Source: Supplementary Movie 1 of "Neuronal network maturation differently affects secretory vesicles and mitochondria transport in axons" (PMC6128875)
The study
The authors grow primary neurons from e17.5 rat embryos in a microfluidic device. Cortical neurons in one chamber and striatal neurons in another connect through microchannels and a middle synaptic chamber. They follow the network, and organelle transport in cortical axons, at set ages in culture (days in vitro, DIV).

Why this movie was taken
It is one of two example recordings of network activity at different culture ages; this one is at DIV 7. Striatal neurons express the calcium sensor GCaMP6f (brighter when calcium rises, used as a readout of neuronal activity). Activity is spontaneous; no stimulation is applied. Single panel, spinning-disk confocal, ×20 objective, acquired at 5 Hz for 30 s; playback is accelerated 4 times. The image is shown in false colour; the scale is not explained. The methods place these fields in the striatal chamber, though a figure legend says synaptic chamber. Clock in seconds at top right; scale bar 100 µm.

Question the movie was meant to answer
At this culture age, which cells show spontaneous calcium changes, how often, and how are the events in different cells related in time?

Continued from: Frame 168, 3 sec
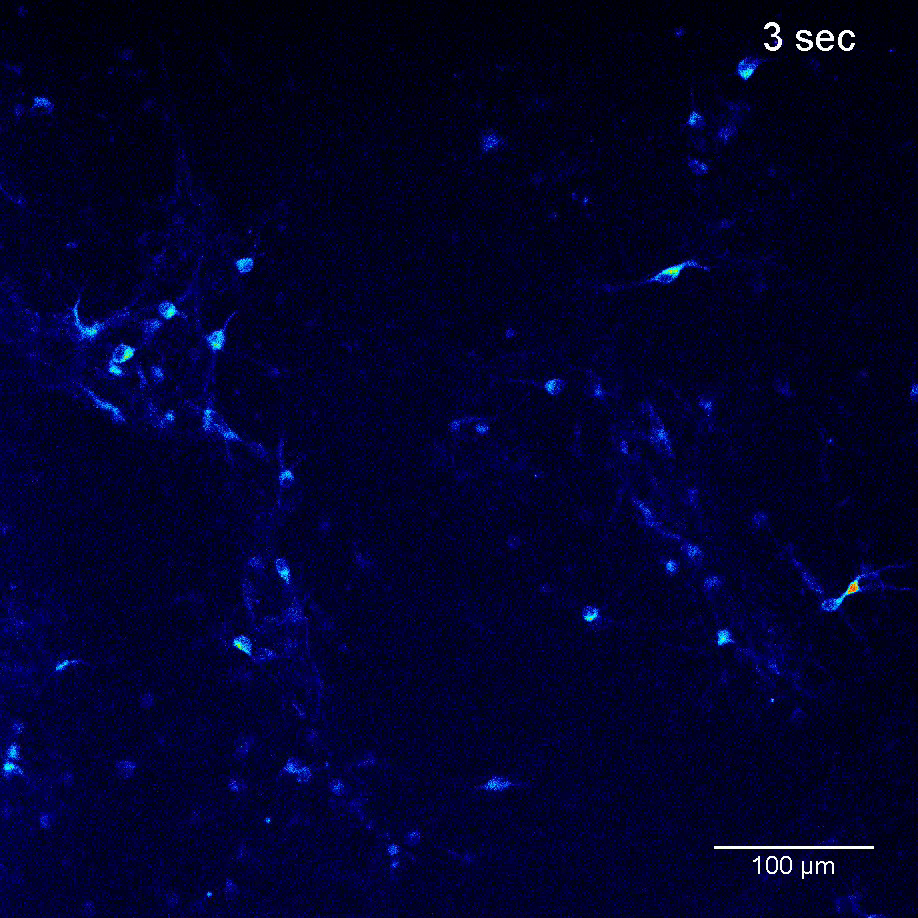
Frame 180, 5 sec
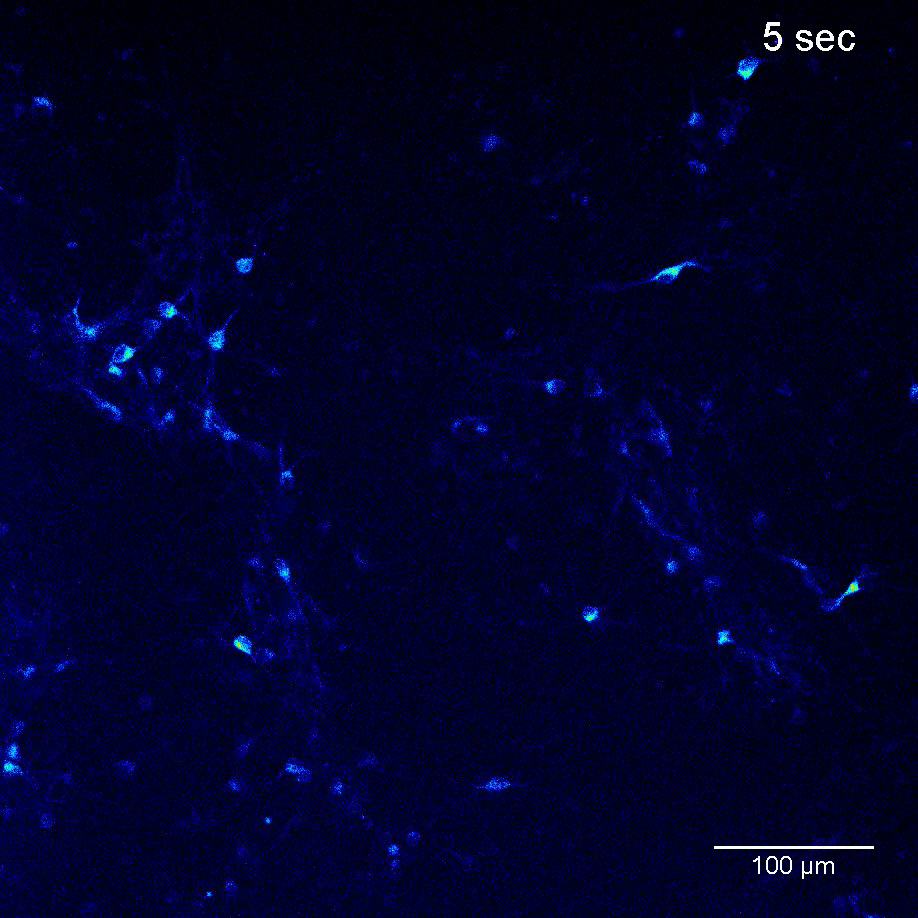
The lower-chain neuron fires its own burst at about 3.4 sec, a little over a second after the right-edge neuron. Its soma and long neurite brighten together within a fraction of a second. The neurite then falls by half in under a second and is almost gone by about 4.5 sec, while the soma decays more slowly through 5 sec. Faster clearance in the neurite is expected from its larger membrane area per volume, though its thinner signal also drops into noise sooner.

A lag near one second is far longer than a direct synaptic delay, and the cells around it stay steady, so intrinsic or private drive remains likelier than spread from the right-edge cell. The first pass already showed this neuron firing at intervals of one to a few seconds, so such a lag will often occur by chance.

The right-edge neuron is clearing calcium, and its rounded partner follows nearly the same time course. The process beyond that partner brightens abruptly near 5 sec while its surroundings do not. So local and sharp a rise is better explained by calcium entering a separate process, perhaps of a neighbour, than by a slight focus change.

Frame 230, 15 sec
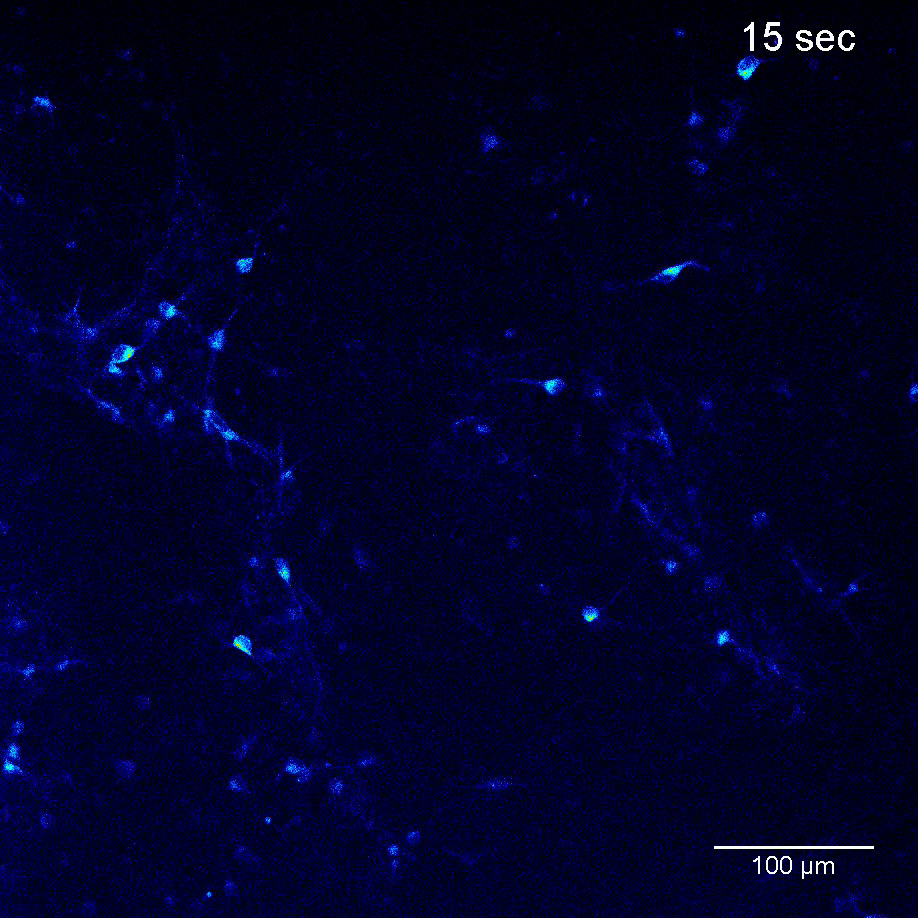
The lower-chain neuron fires six times here, and its neurite shows this better than its soma. The neurite lights up near 6, 8.5, 9.4, 11.5, 12.2 and 13.5 sec, losing half its signal within about half a second after well-separated events. The soma starts several of these bursts before clearing the last, so its calcium summates between 8 and 14 sec, then falls clearly by 15 sec. Intervals of about 0.6 to 2.6 seconds are irregular, and neighbouring chain cells do not follow, which fits intrinsic or private drive.

The spindle-shaped neuron brightens by 7 sec, dims to a low near 13 sec and partly recovers by 14.5 sec. Its calcium fluctuates, probably with weak firing.

A soma in mid-field steps up near 7 sec and rises further to about 14 to 15 sec, when its process becomes traceable, out of step with both cells. The outlying neuron beyond the upper cluster fires at its own times, near 9.5, 12.5 and 14.6 sec. The right-edge neuron simply recovers to low signal, with no second burst yet. Activity remains cell by cell.

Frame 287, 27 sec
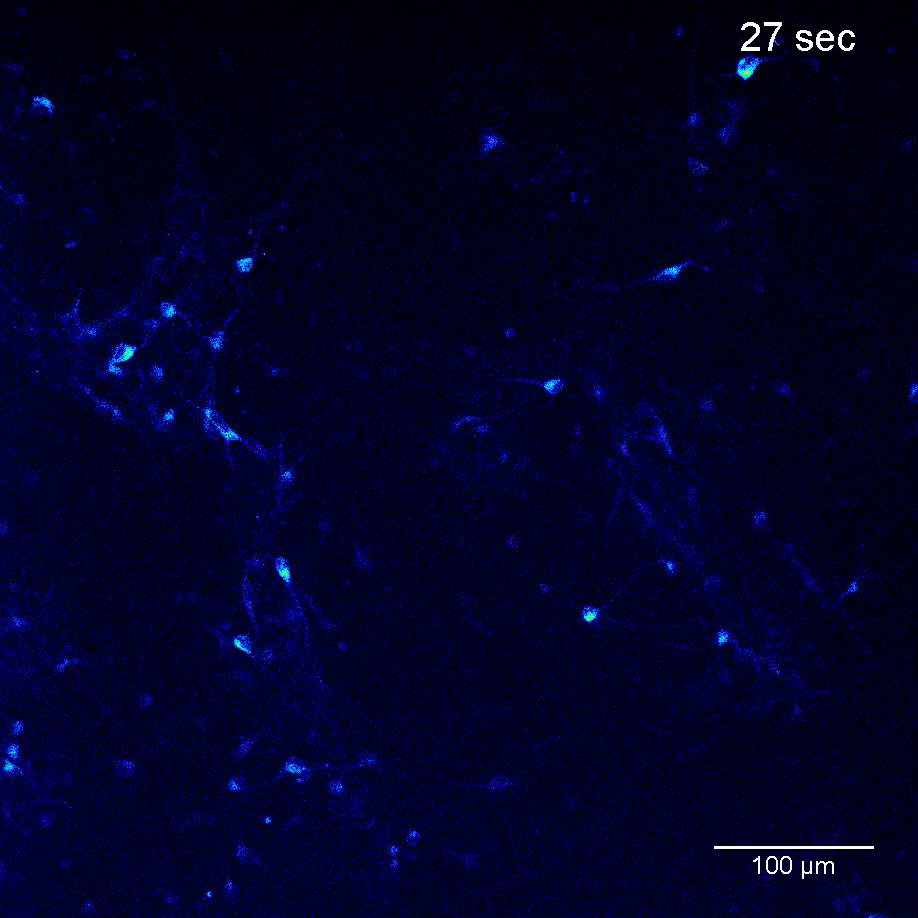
The two neurons seen bursting most strongly here keep independent time, which argues against one driving the other. The lower-chain neuron bursts at about 16, 17, 20, 22.8 and 23.8 sec, then clears calcium by 27 sec. The right-edge neuron fires only once, between 17 and 19 sec, after one lower-chain burst and before the next. Most lower-chain bursts therefore have no right-edge counterpart, and the order of any single pair means little.

The right-edge soma, its fine branches and the rounded body light up together again, along with the isolated spot about 90 µm away, and the body dims somewhat sooner, by about 21 sec. This repeat favours one neuron with an expanded process, although tight coupling of two cells remains possible. Its roughly 16-second interval contrasts with 1 to 3 seconds for most lower-chain intervals here.

A small neuron near the left edge fires a separate slow event from about 22 to 25 sec. The spindle-shaped neuron stays raised from about 17 to 21 sec and ends dimmer. Most other somata show no sharp change, so no network burst appears.

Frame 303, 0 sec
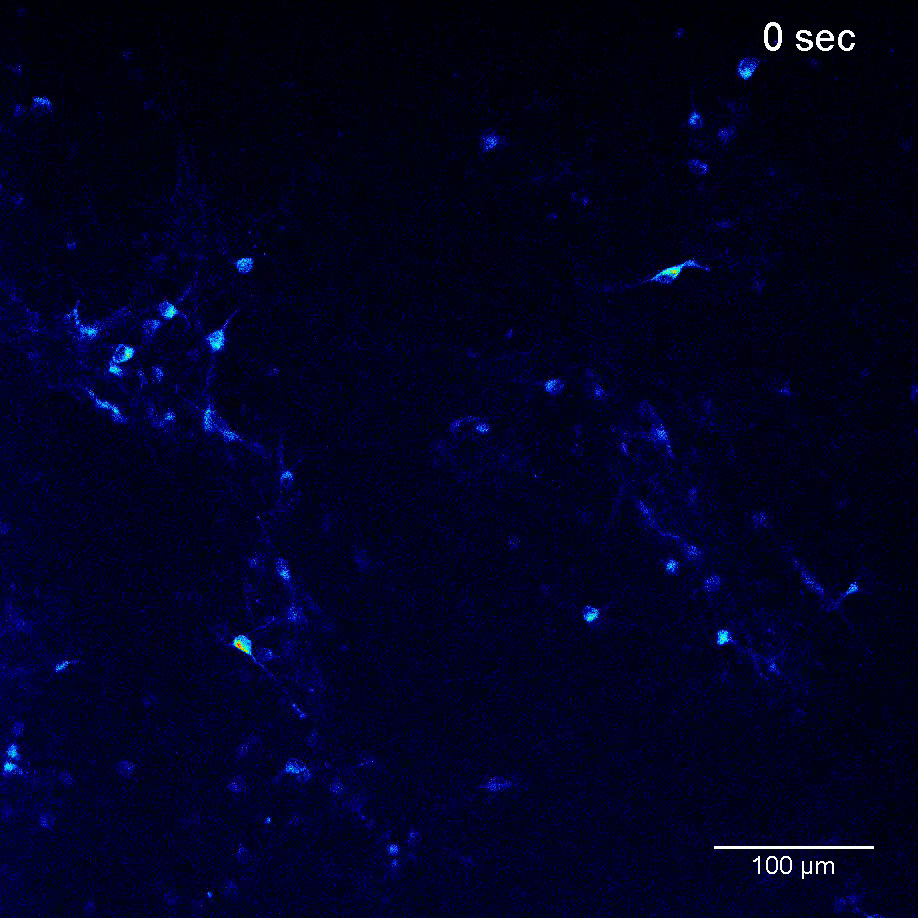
The lower-chain neuron fires two bursts in quick succession at the end of the recording, the second before its soma has recovered from the first. Soma and neurite light up together at 27.4 sec. The neurite fades and the soma dims through 28 sec, then both brighten again at 29 sec. The interval of about 1.6 seconds lies within its earlier irregular range of about 0.6 to 4 seconds. Such irregularity weakens a strict internal pacemaker and leaves room for fluctuating synaptic input reaching mainly this cell.

The tapered soma above it does not follow the cycle, and the bright upper-cluster cell rises only slightly, near the second burst. The right-edge neuron fires a weak event from about 28 sec, and within about a second so do a chain soma below the upper cluster, the small left-edge neuron and the outlying neuron. Most somata stay steady and the spindle-shaped neuron stays dim, so this looks like overlap of independent rhythms.

The clock then returns to 0, so the spindle's sudden brightness is another replay and not an event. The lower-chain soma's high opening signal is best explained as calcium left from a burst before recording began.

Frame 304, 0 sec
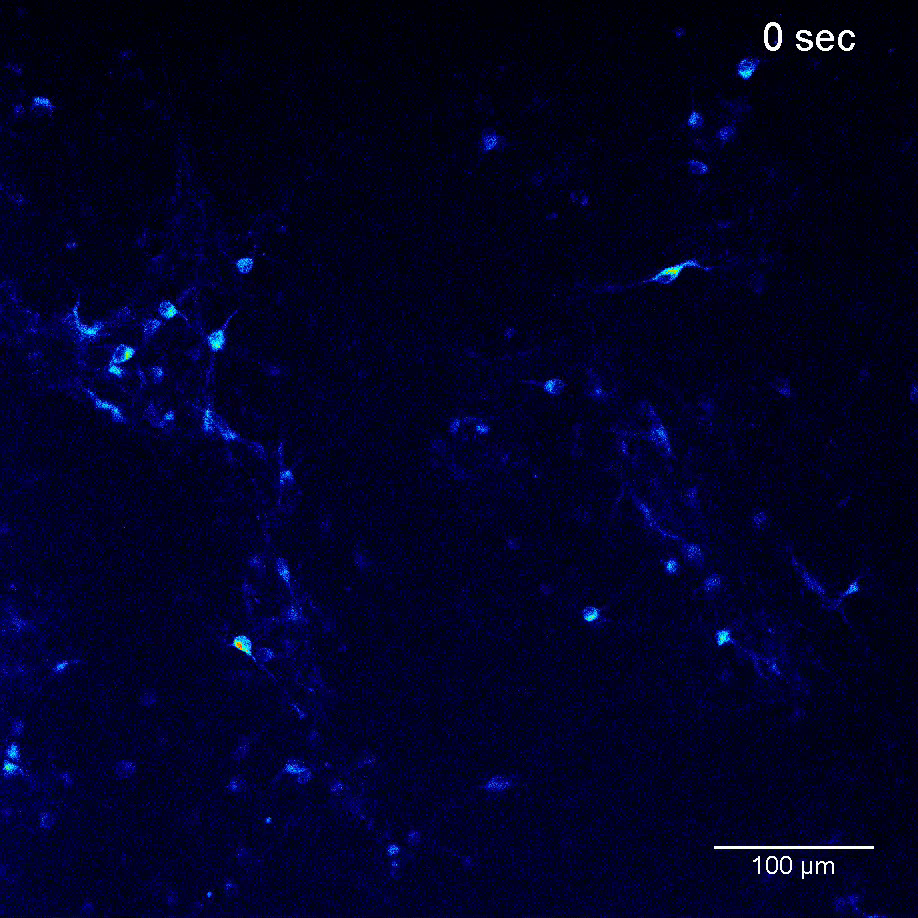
The striatal network does not visibly change over this fraction of a second. No soma starts a calcium transient, cells in the upper cluster and along the chain do not brighten together, and the small differences in thin neurites and in one upper-cluster soma are no larger than frame-to-frame flicker.

The lower-chain neuron keeps a bright soma while its long neurite is only faintly traceable. In its later bursts, the neurite dimmed before the soma, so this pattern fits the late phase of a burst that began before recording, with calcium still leaving the cell body. The soma does not measurably decline here, but its decay takes seconds, so so short an interval cannot confirm clearance or exclude a raised baseline.

The spindle-shaped neuron also holds its signal, and the right-edge neuron remains dim before its first burst. As another replay of the opening, this adds no events and leaves the picture of cell-by-cell activity at DIV 7 unchanged.

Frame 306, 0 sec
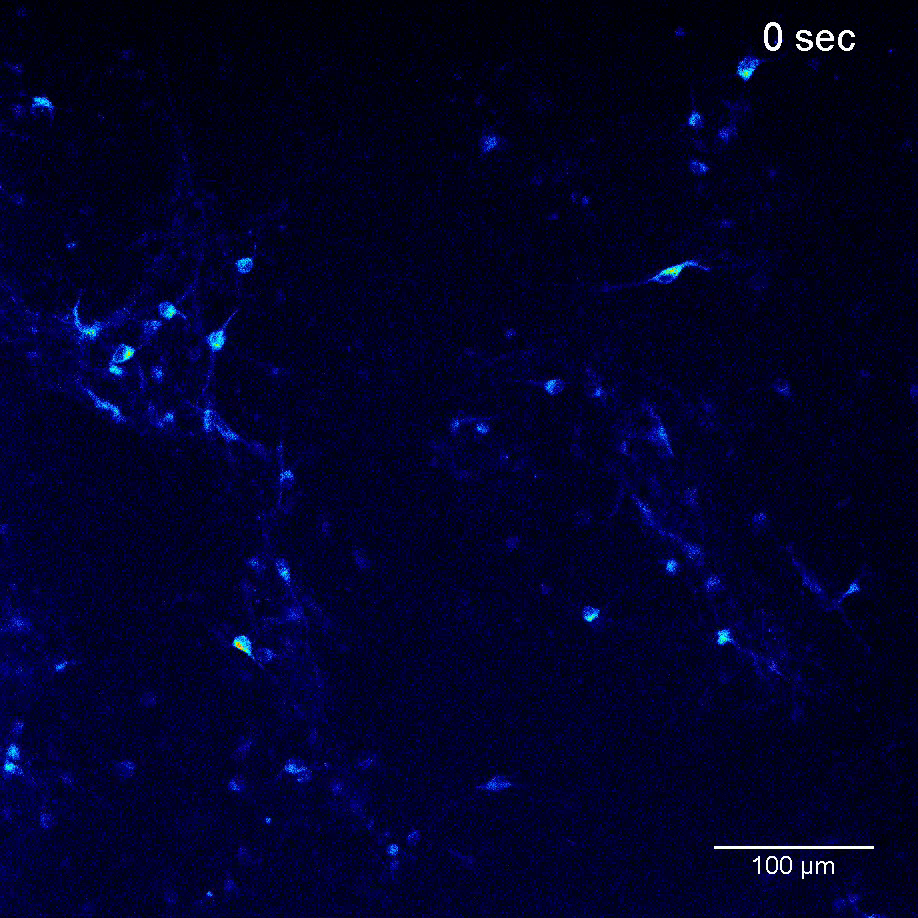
The same two striatal neurons begin their opening transients in this fraction of a second: the outlying neuron beyond the upper cluster and the round soma beyond the spindle-shaped neuron both brighten clearly. Neighbours in the upper cluster and along the chain do not rise with them. The spindle-shaped neuron holds its signal, and the right-edge neuron stays dim ahead of its first burst.

The lower-chain neuron changes the other way. Its long neurite fades until only the stretch near the soma can be followed, while the soma stays bright. The same neuron shows neurite-first fading after its later bursts, so calcium clearance from a burst before recording is the likely reading. Other thin processes, around the upper cluster, stay visible or become slightly clearer, which argues against a uniform signal loss.

This is still the replayed opening, so it adds no events.

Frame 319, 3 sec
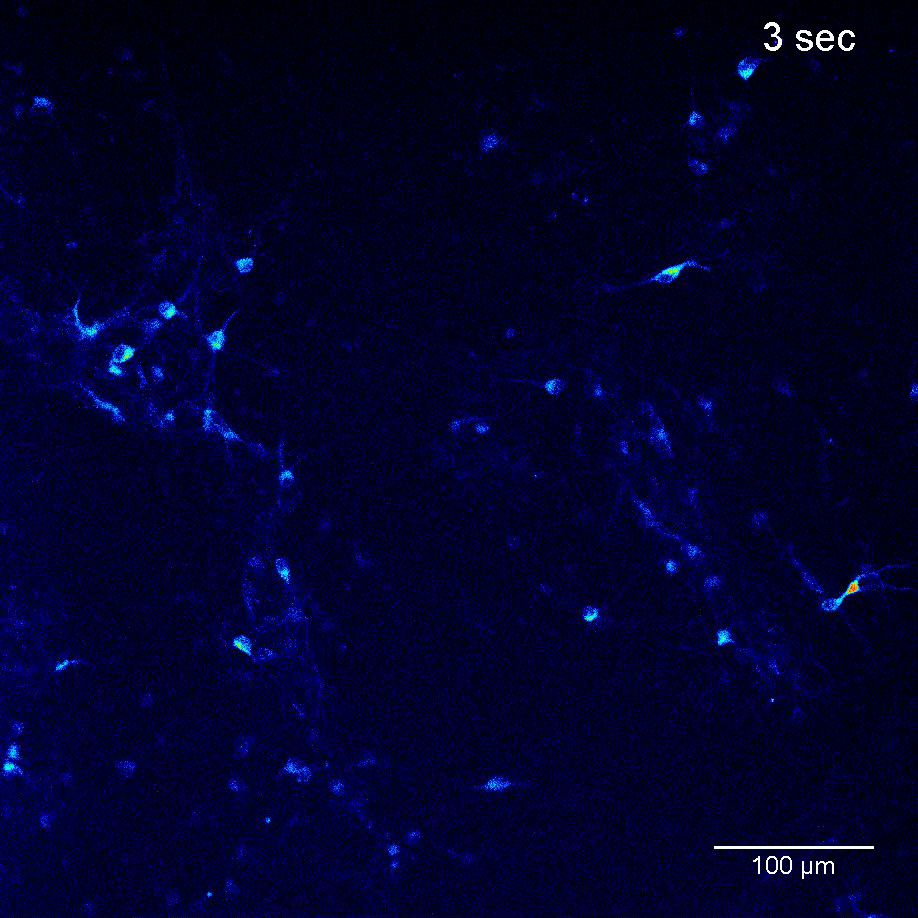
The right-edge striatal neuron starts its first burst within a fraction of a second. It is still dim early in second 2, then soma, fine branches and the process ending in the rounded body all light up together, and the soma keeps climbing to 3 sec. A sharp start followed by a continued rise fits several spikes whose calcium entry outpaces clearance. The rounded body shows no delay at this sampling, which is compatible with one neuron or two tightly coupled cells.

A small neuron near the left edge, beside the lower chain, also brightens and its short process becomes clearer at about the same time. The two cells lie nearly 500 µm apart and most cells between them stay steady, so one overlap is probably chance, though shared input cannot be excluded. The left-edge cell brightened again several times on the first pass while the right-edge neuron stayed dim, which favours chance.

The lower-chain soma dims, which supports clearance from an earlier burst. All of this is the replayed opening, so the right-edge burst is not counted again.

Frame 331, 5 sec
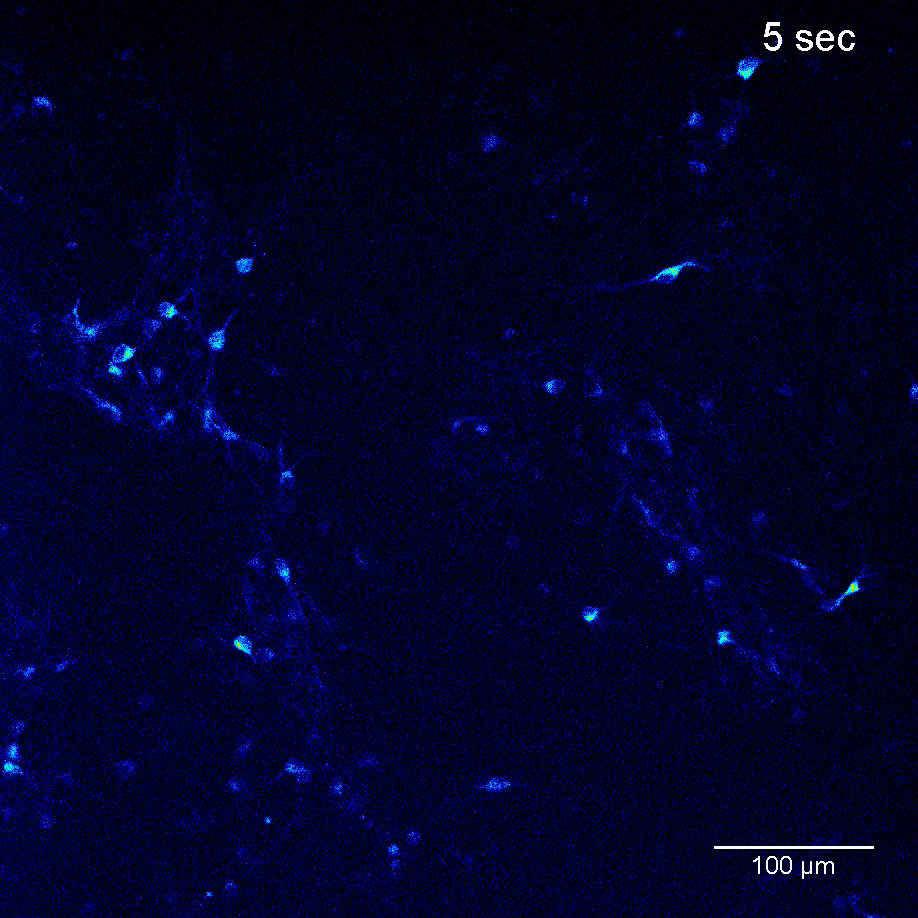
The lower-chain neuron fires the burst already timed at about 3.4 sec. Soma and neurite rise within a fraction of a second, including a brighter patch far along the neurite. The neurite then drops out over about a second while the soma is still clearing calcium at 5 sec. Most of the upper cluster and the tapered soma just above stay steady, so this burst recruits no visible neighbours.

Near the left edge, the small neuron that brightened at 2 to 3 sec dims, and a cell about 20 µm away, barely visible before, rises from about 4.2 sec and is bright by 5 sec. This second cell is the one that fired slow events near 15 and 23 sec on the first pass. The apparent handover could be weak local coupling, but a lag of two seconds is too long for direct synaptic transmission, and the first cell also brightened near 7.5 and 10 sec without a response from the second, so chance is likelier.

At the right edge, fine branches fade while the soma is still bright, and the process beyond the rounded body again brightens abruptly near 5 sec. This remains the replay, so neither main burst counts again.

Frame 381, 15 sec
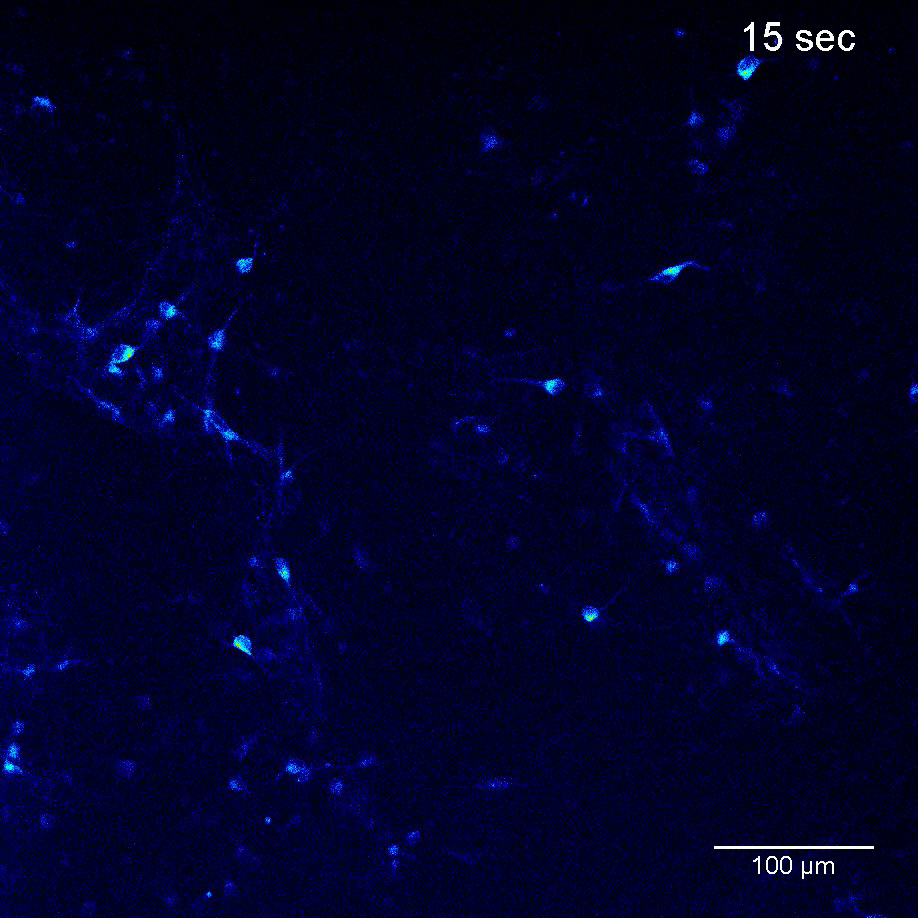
The lower-chain neuron again shows its six bursts, at about 6, 8.5, 9.4, 11.5, 12.2 and 13.5 sec, and calcium enters more than one of its branches. In the stronger bursts, a short process pointing into the chain lights up along with the soma and long neurite. This fits spikes invading the whole cell and opening calcium channels in each branch. The tapered soma that this process points toward does not follow, so contact there, if any, produces no visible spread. The long neurite fades between well-spaced bursts while the soma stays high, and the soma clears by 15 sec.

The small pair near the left edge fires separately. One cell brightens near 7.5, 10 to 11 and 14 sec. Its partner, quiet from about 8 to 13 sec, rises from about 14 sec into a clear second event near 15 to 16 sec, while the first cell is dimming. Their different rhythms weaken the handover I suggested; independent firing is likelier.

The mid-field soma and its process reach their brightest late, and the right-edge neuron has recovered. As replay, none of the main events counts again.

